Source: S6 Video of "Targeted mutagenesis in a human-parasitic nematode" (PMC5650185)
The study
The authors inject CRISPR-Cas9 components against unc-22, the gene for the large muscle protein twitchin, into the gonad of free-living adult females of the human parasite Strongyloides stercoralis. They collect the F1 progeny as infective third-stage larvae (iL3s) and test their movement and their response to nicotine, an acetylcholine receptor agonist.

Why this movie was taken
It is an example from the nicotine assay. It shows one F1 iL3 from the unc-22 targeting experiments (printed label "unc F1 iL3") on an agar plate, after 8 min in 1% nicotine solution. A companion movie shows a wild-type iL3 under the same treatment. The image is a single greyscale view in a round field; no fluorescent marker or colour is described for it. The target site and delivery method used for this larva are not stated. Scale bar 100 µm. There is no printed clock, and the frame interval is not given; many frames in the file are repeats (about 201 of 600 are distinct).

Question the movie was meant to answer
What does the body of this larva do after 8 min in nicotine: does it move, and if so how, where along the body and how continuously?

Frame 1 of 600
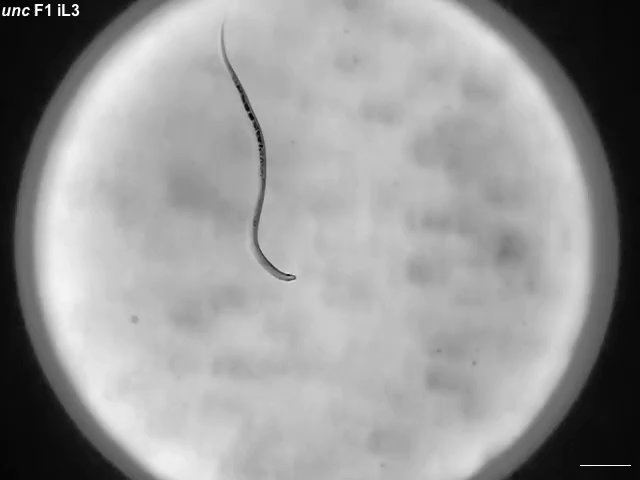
This is a single *Strongyloides stercoralis* infective larva, a non-feeding stage that must crawl to find a host. It measures roughly 550-600 µm along its curve, as expected for an iL3. The blunt end is probably the head: the clearer stretch behind it, about 40% of the body, fits the long iL3 pharynx, while the dark granules further back are probably intestinal stores, ending before the thin tail.

In nematodes, longitudinal body-wall muscles pull against a pressurised body and elastic cuticle. Acetylcholine from motor neurons excites muscle on one side while the opposite side relaxes, and alternating bends travel along the body as a wave. Twitchin, a giant titin-like kinase of the thick-filament (A-band) region, helps regulate myosin contraction and relaxation; in *C. elegans*, losing it makes muscle twitch.

Nicotine opens acetylcholine receptors on the muscle directly, bypassing normal neural patterning. Sustained activation normally drives contraction and paralysis, whereas in *C. elegans unc-22* mutants it provokes twitching. The assay therefore tests how the muscle itself handles forced excitation.

After 8 min in nicotine, the larva holds a shallow S, with opposite bends at midbody and behind the head, so muscle shortening or resting posture is unequal between sides. One frame cannot separate crawling, twitching and paralysis, and the label does not establish this larva's genotype.

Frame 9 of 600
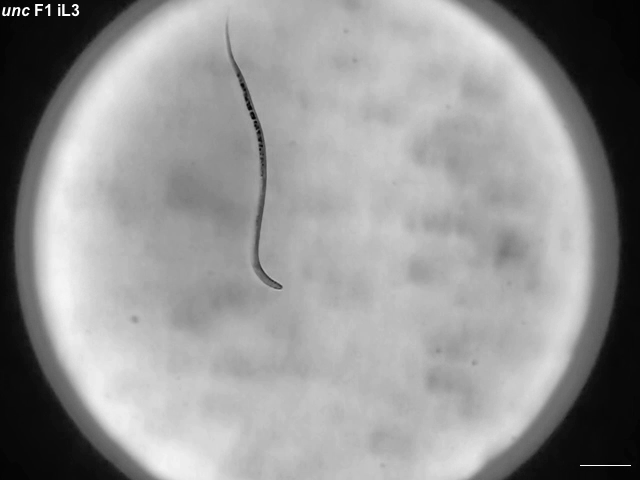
The larva is not paralysed: its body-wall muscle is still contracting and letting go after 8 min in nicotine. Between these two frames the anterior third almost straightened, bent again, deepened into a broad hook, then opened to the short bend now just behind the head. That last swing carried the head roughly 100 µm between successive distinct images. The dark intestinal region and tail also shifted and re-curved, so the activity is not confined to the head.

The anterior bend kept the same concave side throughout, so muscle on that side is probably shortening repeatedly and incompletely relaxing, rather than trading fully with the opposite side. The larva ends close to where it began, gaining little ground from this effort. Forced receptor activation of muscle lacking normal twitchin control could produce this, but residual neural bending could too. The images jump too far between poses to show whether bends travel along the body.

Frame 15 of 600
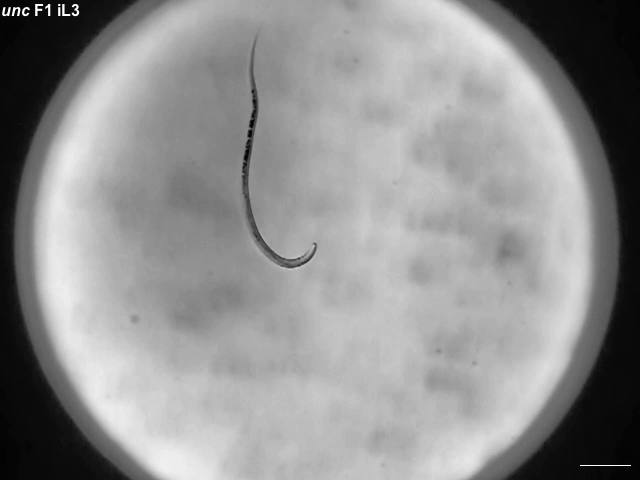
The larva's muscle can still relax on one side and shorten on the other. The midbody, including the front of the intestine, reversed its curvature, so the sides traded roles there. First both existing bends deepened: the head curled into a tighter hook, the rear of the body arched further the opposite way and the tail swung about. Then the anterior bend broadened back to near midbody, while the opposite bend shrank to a slight kink near the rear of the intestine.

A bend passing from head to tail would look like this, but so would separate contractions of neighbouring muscle, and three distinct poses cannot choose between them. The larva makes no headway: its head was drawn a little over 100 µm sideways and back toward the body. My earlier idea of one-sided incomplete relaxation now applies at most to the head region, where the concave side has not changed.

Such abrupt, regional contractions are compatible with twitchin loss. In the nematode Panagrolaimus, weak unc-22 twitchers make C-shaped bends to both sides while head and tail twitch (PMC9935820), so 'twitching' need not be a fine tremor.

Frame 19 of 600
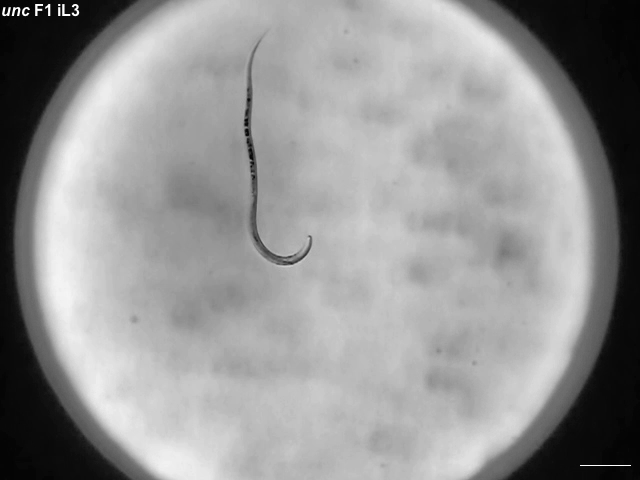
The larva's muscle is still redistributing tension between its two sides, now in smaller, regional adjustments. The broad anterior bend has drawn forward into a tighter hook behind the head. Behind it, the stretch at the front of the intestine has flipped to a shallow opposite bend, undoing the reversal made one pose earlier. The rear of the intestine now bends slightly to the head's side, and the tail curls more strongly that way.

This weakens my earlier head-to-tail wave: the new opposite bend appears between two same-side bends rather than starting at the head. Neighbouring muscle regions may be contracting semi-independently under nicotine, or the bends may have shifted back toward the head, as in a reversal. This is a single pose change, so it cannot separate them.

Head and tail each moved only about 20 µm, with little net progress. The head's concave side remains unchanged, still consistent with incomplete relaxation there. Whether this is twitching remains open.

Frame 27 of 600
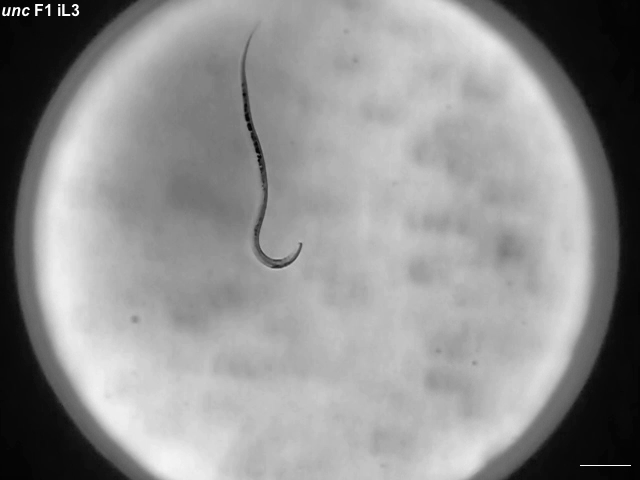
The larva's muscle keeps re-contracting in different regions, while the anterior stays pulled to one side. First the head hook widened and the tail curled harder toward the head's side. Next the tail swung about 100 µm the other way, as the dark intestinal region arched opposite to the head. That arch then appeared farther forward, just ahead of the dark granules, confining the hook to a shorter anterior stretch, while the tail bent back to the head's side.

The arch's forward shift would fit a brief backing movement, as I left open in the last note, but three new poses cannot separate a passing bend from one region letting go while its neighbour contracts. The granules shifted only about 10 µm tailward, so if this is a backing stroke it produces almost no thrust.

The head's concave side never changed, so muscle there may remain contracted while muscle farther back switches. Whole regions bend at once, and the tail does so within a single pose change, which fits abrupt contraction better than a smooth crawl.

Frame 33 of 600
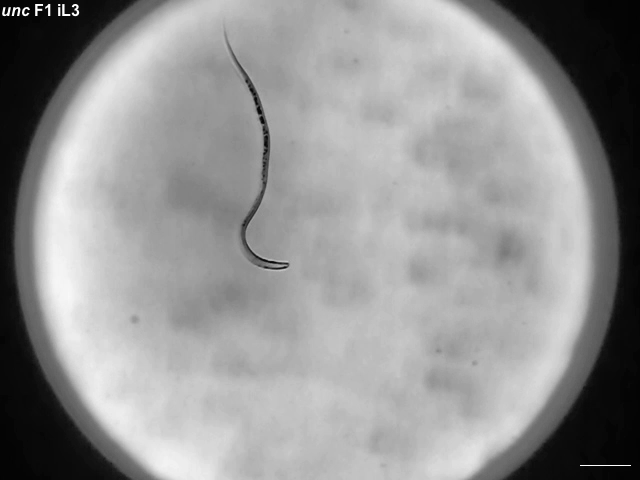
The larva's bends now sit farther back than before, the opposite of the last interval. The arch that lay just ahead of the dark granules moved back into them, then deepened. The tail's bend toward the head's side withdrew to the thin tail, whose tip swung about 60 µm the other way. The hook first widened, then its front opened, leaving its sharpest curve farther from the head.

A head-to-tail shift of all three bends is what a forward stroke would look like, but it follows an apparent backward shift almost at once and lasts only two poses. Muscle regions contracting and relaxing without a shared order would also shift bends first one way, then the other. I therefore do not take it as evidence of ordered motor output. The granules moved only about 10 µm along the body's length.

The head tip has nearly straightened. My suggestion of persistent contraction there is therefore weakened: that muscle can let go, although the broader anterior bend keeps its side.

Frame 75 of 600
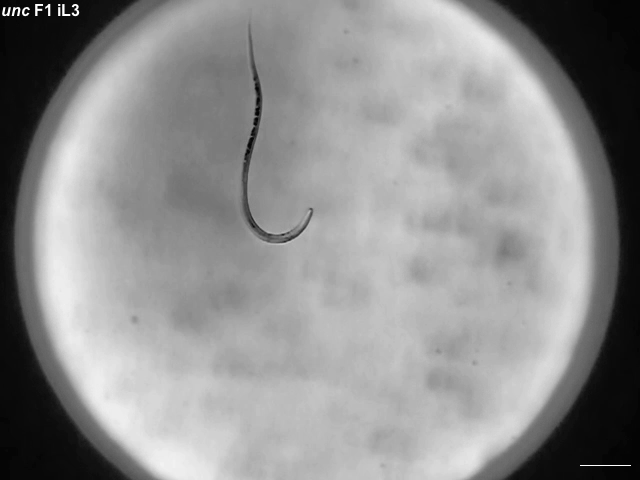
The larva's muscle stays active and unparalysed, with bending strongest in the front part of the body but always toward the same side there. The anterior hook nearly straightened, then the midbody arched hard the opposite way, throwing the body into a deep S. That arch then collapsed while the hook returned and the tail swung about 100 µm toward the head's side. While the intestinal region stayed almost straight, the hook opened and partly re-formed, then closed into the present U, lifting the head almost another 100 µm.

Nematodes usually bend dorsoventrally, so one of those muscle fields is probably dominating near the head. It relaxes between pulls, which argues against locked contraction there. Biased motor drive and abnormal muscle excitability under nicotine could both cause this.

The head-to-tail order in my last note did not clearly persist, and the poses are too far apart to follow a wave. The granules shifted only 10-20 µm tailward, so repeated effort still yields almost no travel.

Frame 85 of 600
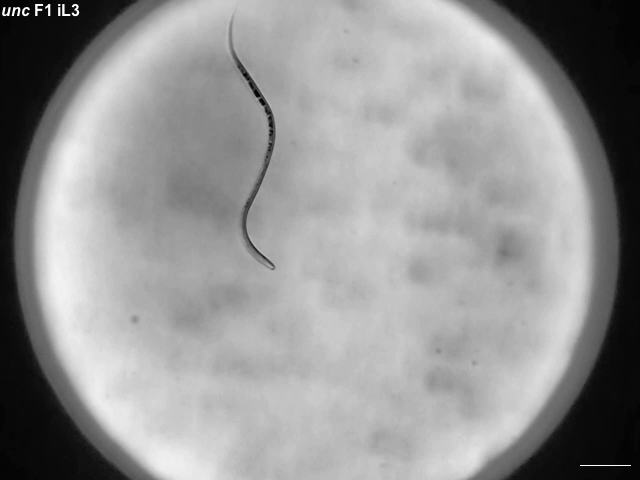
The larva's anterior muscle lets go of its strong one-sided pull, then re-contracts on the same side. The U opened until the body was almost straight, swinging the head about 170 µm. The head then bent back toward its usual side while the tail swung about 90 µm that way. Finally the tail swung back and the body drew into the present S, with a tighter bend behind the head.

From the near-straight pose onward, the opposite arch stayed near the front of the dark granules, shrinking or deepening in place. There, local muscle tension seems to rise and fall rather than a bend passing through, which supports weakly coordinated regional contraction over an orderly wave. With only three new poses, a wave could still have been missed.

The near-straight pose confirms that muscle along the whole body can relax, so nicotine has not locked it in contraction. The granules shifted only about 10-20 µm tailward, so there is little travel, and still no resolvable fine twitch.

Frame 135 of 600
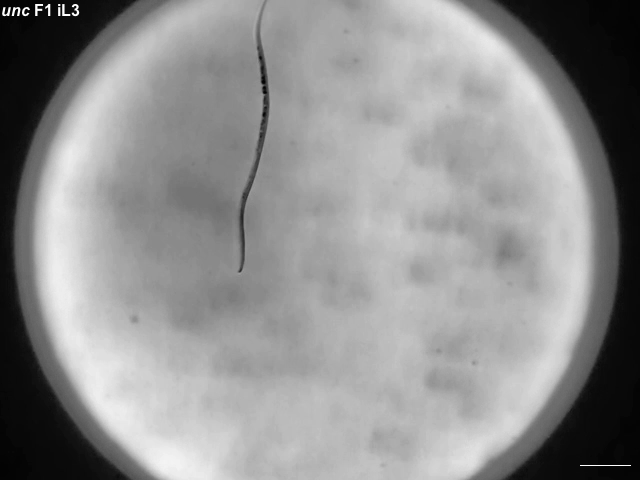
The larva's muscle changes its pull so often that the body takes a new C or S shape in almost every distinct image, while the most anterior muscle still bends mainly one way. From the S it straightened, then passed through several C shapes with head and tail curved to the head's usual side, and between them S shapes with an opposite arch at midbody, including one deep S with a tight hook. Head swings between successive poses reached about 170 µm. The interval ends nearly straight.

The opposite arch does not simply wax and wane in place, as I suggested in the last note, because its region reversed repeatedly: curvature at the front of the intestine changed side in most of the pose changes here. The switches follow no regular beat, so this looks less like rhythmic motor drive than like muscle regions contracting and releasing in irregular combinations, although the pose gaps could hide some order.

The extreme head tip now turns slightly to the opposite side, so one-sided pull is not absolute even there. The granules have crept another 20-30 µm tailward. The activity never pauses between distinct images.

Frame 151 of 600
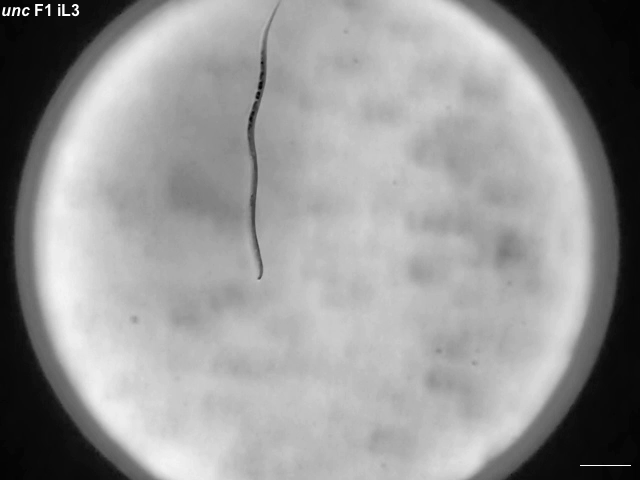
The larva's muscle drives another round of large bends, then relaxes most of it. The head first turned back toward its usual side by about 40 µm, then swung some 120 µm farther as the tail swung the same way, making a broad C. The hook tightened behind the head as the intestinal region arched the opposite way, giving an S that deepened. In the last step the hook let go, the head swung about 80 µm back, and the body straightened into several shallow bends.

The sequence passes again through C and S shapes, but without an even spacing that would mark a motor rhythm. Muscle on the usual side near the head still produces the strongest pulls, which biased drive or altered excitability could explain. That muscle also relaxes within one pose change, so force generation is not locked on.

The granules now lie perhaps 10-20 µm headward, so the weak backward drift did not continue. There is no rest: every new image shows a new posture.

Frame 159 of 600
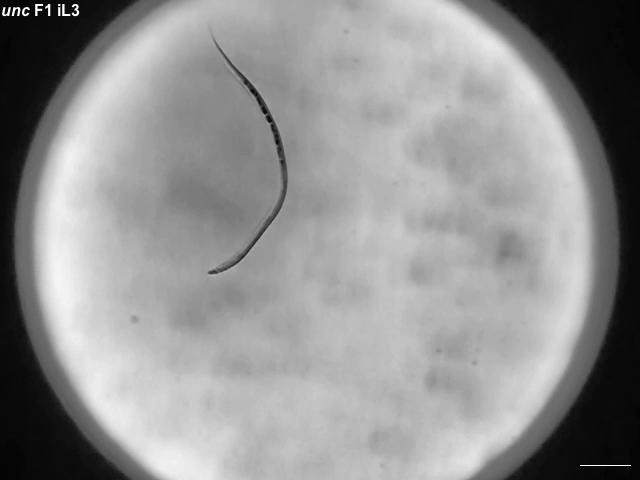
The larva's muscle now trades sides fully from head to tail, with bends that appear to move tailward. From near straight, head and tail first swung the same way, and the body formed a broad C centred on the midbody. Next the head swung about 165 µm the other way, while the original bend survived only around the rear intestine and tail. Finally the new bend deepened at midbody into a nearly mirror-image C, leaving only a trace of the old curve near the tail tip.

This order is the clearest resemblance so far to a forward wave, in which motor neurons alternate the two muscle fields from head to tail. With only three new poses, though, two separate strong contractions on opposite sides would leave the same images. It corrects my emphasis on one-sided anterior pull: that muscle can bend strongly both ways, unless the larva rolled over between poses.

The granules were carried about 50 µm headward as the C formed, and the front of the intestine a similar distance along with a sideways shift, so some of this is recoil from the bending. Muscle on both sides clearly generates force and lets go despite nicotine.

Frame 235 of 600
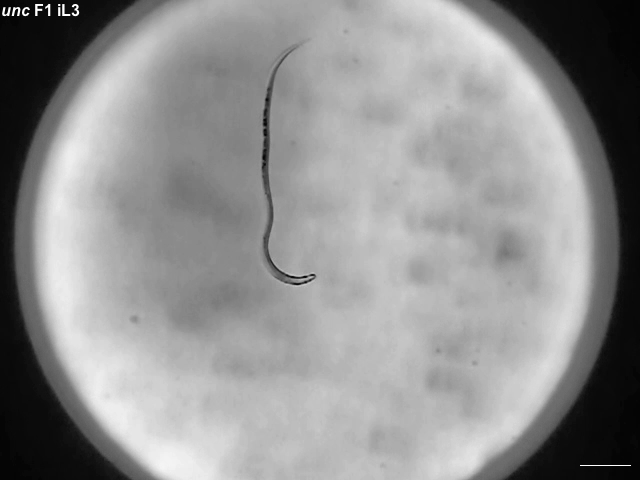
The larva's anterior muscle flicks from hook to near-straight and across to the other side many times, so the full reversal in the last note was not a one-off. The head first swung back to its usual side and formed a hook. It then opened and re-hooked in nearly every new pose, swinging 95-130 µm each time. Next a bend to the other side built up along the pharynx, vanished for one pose as the body became a C toward the usual side, and returned. In the middle of the interval the pharynx bent the other way while the rear intestine bent to the usual side, and the pharyngeal bend switched off and on again. Late on, the opposite bend sat at the front of the intestine, and the interval ends with the hook restored.

The late shift of that bend could be a short forward wave. But most bends here appear and disappear where they are, and pharynx and midbody change side without a common order, which fits poorly coordinated muscle regions. Repeated crossings make a single body roll a less likely explanation and weaken my earlier idea of strongly one-sided anterior pull. The tail keeps curling toward the hook's side, varying only in depth.

The front of the intestine moved mainly sideways, by about 40 µm, so this effort yields almost no travel.

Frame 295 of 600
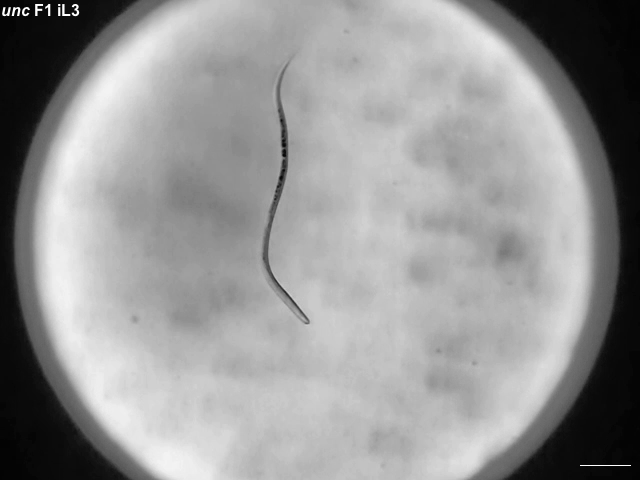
The larva's muscle pulls the head away from its hooked side several times, each pull followed by release or a strong pull back. The hook first opened as the front of the intestine arched the opposite way, and the head swung about 180 µm. After a partial return, the opposite bend deepened into a C and was gone in the next pose, with another swing of about 180 µm. A milder opposite bend through the intestine followed, then a nearly straight body, then the deepest opposite C, which this time included the head itself. Finally the larva made two C shapes toward its usual side, with a near-straight pose between and after them.

Muscle on both sides can therefore shorten strongly and relax almost completely from one pose to the next, so nicotine has neither abolished alternation nor locked the muscle. In the last opposite C the head joined after the intestine, while other bends appeared all at once, which weakens my earlier emphasis on forward waves and suggests no fixed order. The tail mostly kept its curl to the usual side.

The granules rocked along the body's axis and ended roughly 50 µm headward, no clear gain beyond that rocking.

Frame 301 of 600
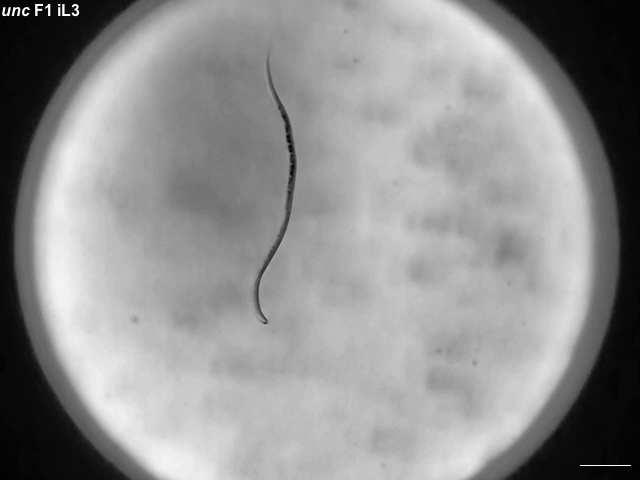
The larva's muscle contracts toward one side along most of the body, then the middle of the body pulls the other way. The anterior bend first broadened through the pharynx to the front of the intestine, while the tail curled hard to the same side. This made a broad C, with only a weak opposite kink left at the rear granules. The opposite arch then took over the dark region and the rear pharynx, squeezing the original bend into a short hook behind the head. The tail swung back by 100 µm or more and kept only a faint curl.

The hook's retreat toward the head could be a brief backing stroke, but it could equally be the midbody muscle of the other side contracting by itself. Two new poses cannot separate these. The granules shifted only 10-15 µm tailward, a small part of the last interval's headward gain, so this is mainly bending on the spot. A whole-body C and its replacement by an S within one pose change show how quickly these regions change tension.

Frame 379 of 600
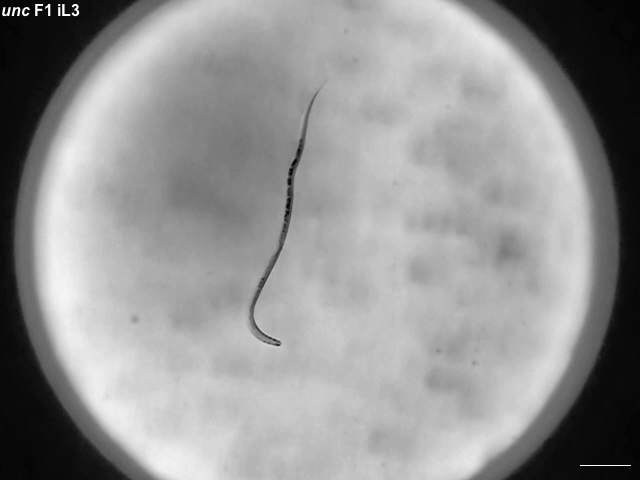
The larva's muscle works through a long run of hooks, C shapes and reversals, and this time the body gains some ground. The short hook behind the head first re-formed and broadened along the pharynx, then the body nearly straightened. A deep C followed, sharply bent at the dark granules, with the head hooked the same way. After smaller reversals the larva made another broad C and then, within one pose change, crossed to a bend toward the other side, throwing the head almost 200 µm. It crossed back at once. A spell of milder S shapes followed, then two more deep C shapes and finally a tight hook with a nearly straight midbody.

The bend at the granules in the first C might have come from the earlier hook, but the body straightened in between, so I cannot call it a travelling wave. Strong crossings between single poses fit abrupt, whole-region contractions better than orderly waves. The granules ended roughly 65 µm headward, mostly gained as the larva unbent from its C shapes and crossed sides, so irregular bending can still push the body along a little. Nicotine has abolished neither force nor relaxation.

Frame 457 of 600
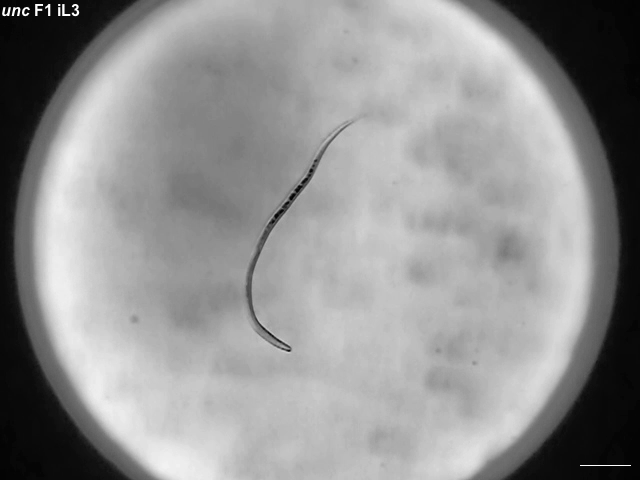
The larva's muscle again pulls hard on both sides, and the body re-bends in almost every distinct image. A strong C toward the usual side was followed at once by an opposite bend along the pharynx, with a head swing of about 185 µm and a tail swing of about 100 µm. After a spell of hooks to the usual side, the front of the body folded almost at right angles along the pharynx, a mirror of the usual hook, while the tail curled strongly toward the hook's usual side. That fold eased, then the front pulled again into an opposite C before the larva let go to nearly straight. From there it swung between hooks to the usual side and shallower opposite bends, and it ends with the anterior bend spread to the front of the intestine.

The sharp fold and the second opposite C further weaken my idea of one-sided anterior pull. At the front of the intestine the curvature changed side in nearly every pose change, independently of the pharynx, so adjoining muscle regions do not follow one another in a steady wave. The thin tail end mostly kept its curl, so it probably swings partly because the rear intestine bends.

The granules gained only about 30 µm headward.

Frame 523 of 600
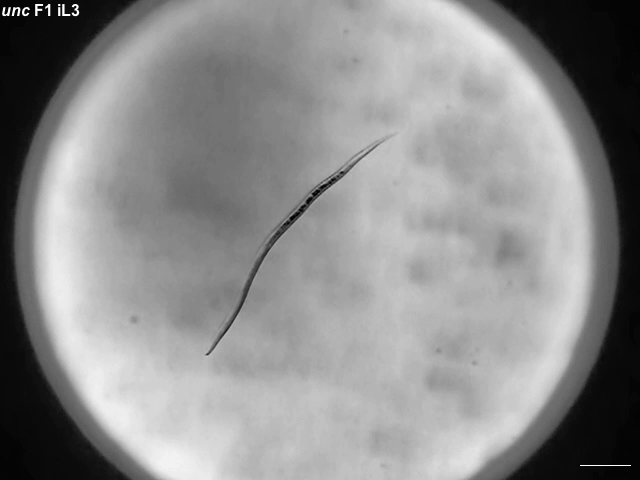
The larva's muscle keeps switching sides, with two strong opposite pulls that the body throws off within a pose or two. The head first crossed about 185 µm, replacing the hook with a bend along the pharynx that deepened toward the dark granules. In the next pose that arch was nearly gone and the head had swung back, before an arch at the front of the intestine re-formed with a new hook at the head, and the tail then swung by more than 110 µm. The hook returned along the pharynx, and the body became almost perfectly straight. From there it folded hard the other way into a C through pharynx and intestine, and recoiled at once, head and tail swinging about 175 and 110 µm. Smaller reversals lead to the present near-straight pose.

The bends sit along the route a forward wave would take, but the arch disappeared between them, so renewed contraction in each region is at least as likely. Straightening between pulls shows that the muscle relaxes fully and is promptly excited again.

The tail's curl to its usual side shallowed in some deep arches and is faint now, though it did not reverse. The granules ended a few tens of micrometres from where they began, mostly sideways.

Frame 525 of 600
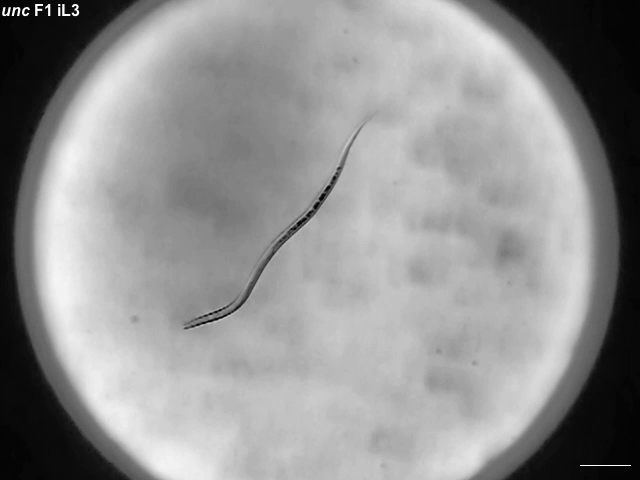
The larva's muscle has left its brief near-straight rest and is pulling on alternating sides in several neighbouring regions at once. The shallow turn behind the head has sharpened, carrying the head about 65 µm sideways. The front of the intestine still bends the opposite way, the rear intestine now bends to the head's side, and the tail tip recurves slightly. The tail swings about 55 µm to the same side as the head, while the granules shift about 15-20 µm the other way. This sideways recoil, with no clear gain along the body, fits internal contraction with little thrust.

A bend deepening near the head with opposite bends behind it could be the start of another forward wave from motor neurons. This is only one pose change, though, and contractions in separate muscle regions would look alike. The relaxation was short-lived, so nicotine has not exhausted or paralysed the muscle. No fine twitch is resolved.

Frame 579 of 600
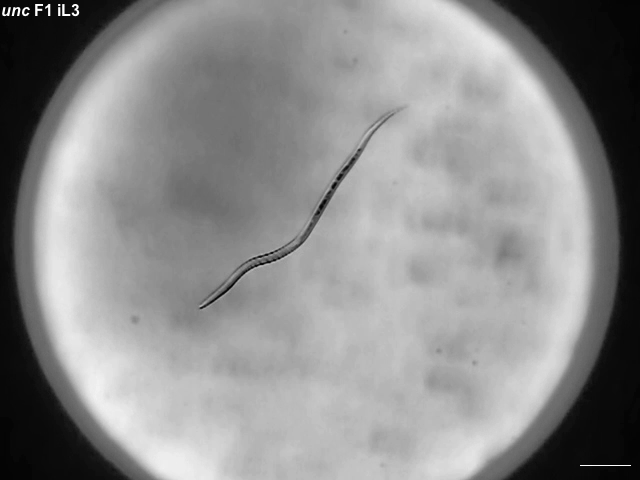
The larva's muscle does not carry the building bend straight down the body: it switches sides first. The turn behind the head sharpened, was gone in the next pose as the head swung about 100 µm and the body bent the other way, and only then did a broad arch appear across the midbody. That arch gave way to a C toward the head's usual side, with head and tail swinging roughly 130-140 µm. Several more crossings of the head followed, each 120-135 µm, with a nearly straight midbody in some poses and strong curls of head or tail in others. Late on, the head crossed to the side opposite its usual hook, a deep S formed with its main arch at the front of the intestine, and that arch shallowed in place while the tail kept swinging.

This removes the forward wave I suspected in the last note. Bends that vanish between neighbouring positions, and one that fades where it stands, fit irregular regional contraction better than patterned motor drive. The head moved only a few tens of micrometres per pose while the last arch faded, though the tail stayed active, so effort is uneven along the body.

The granules end about 50 µm tailward.

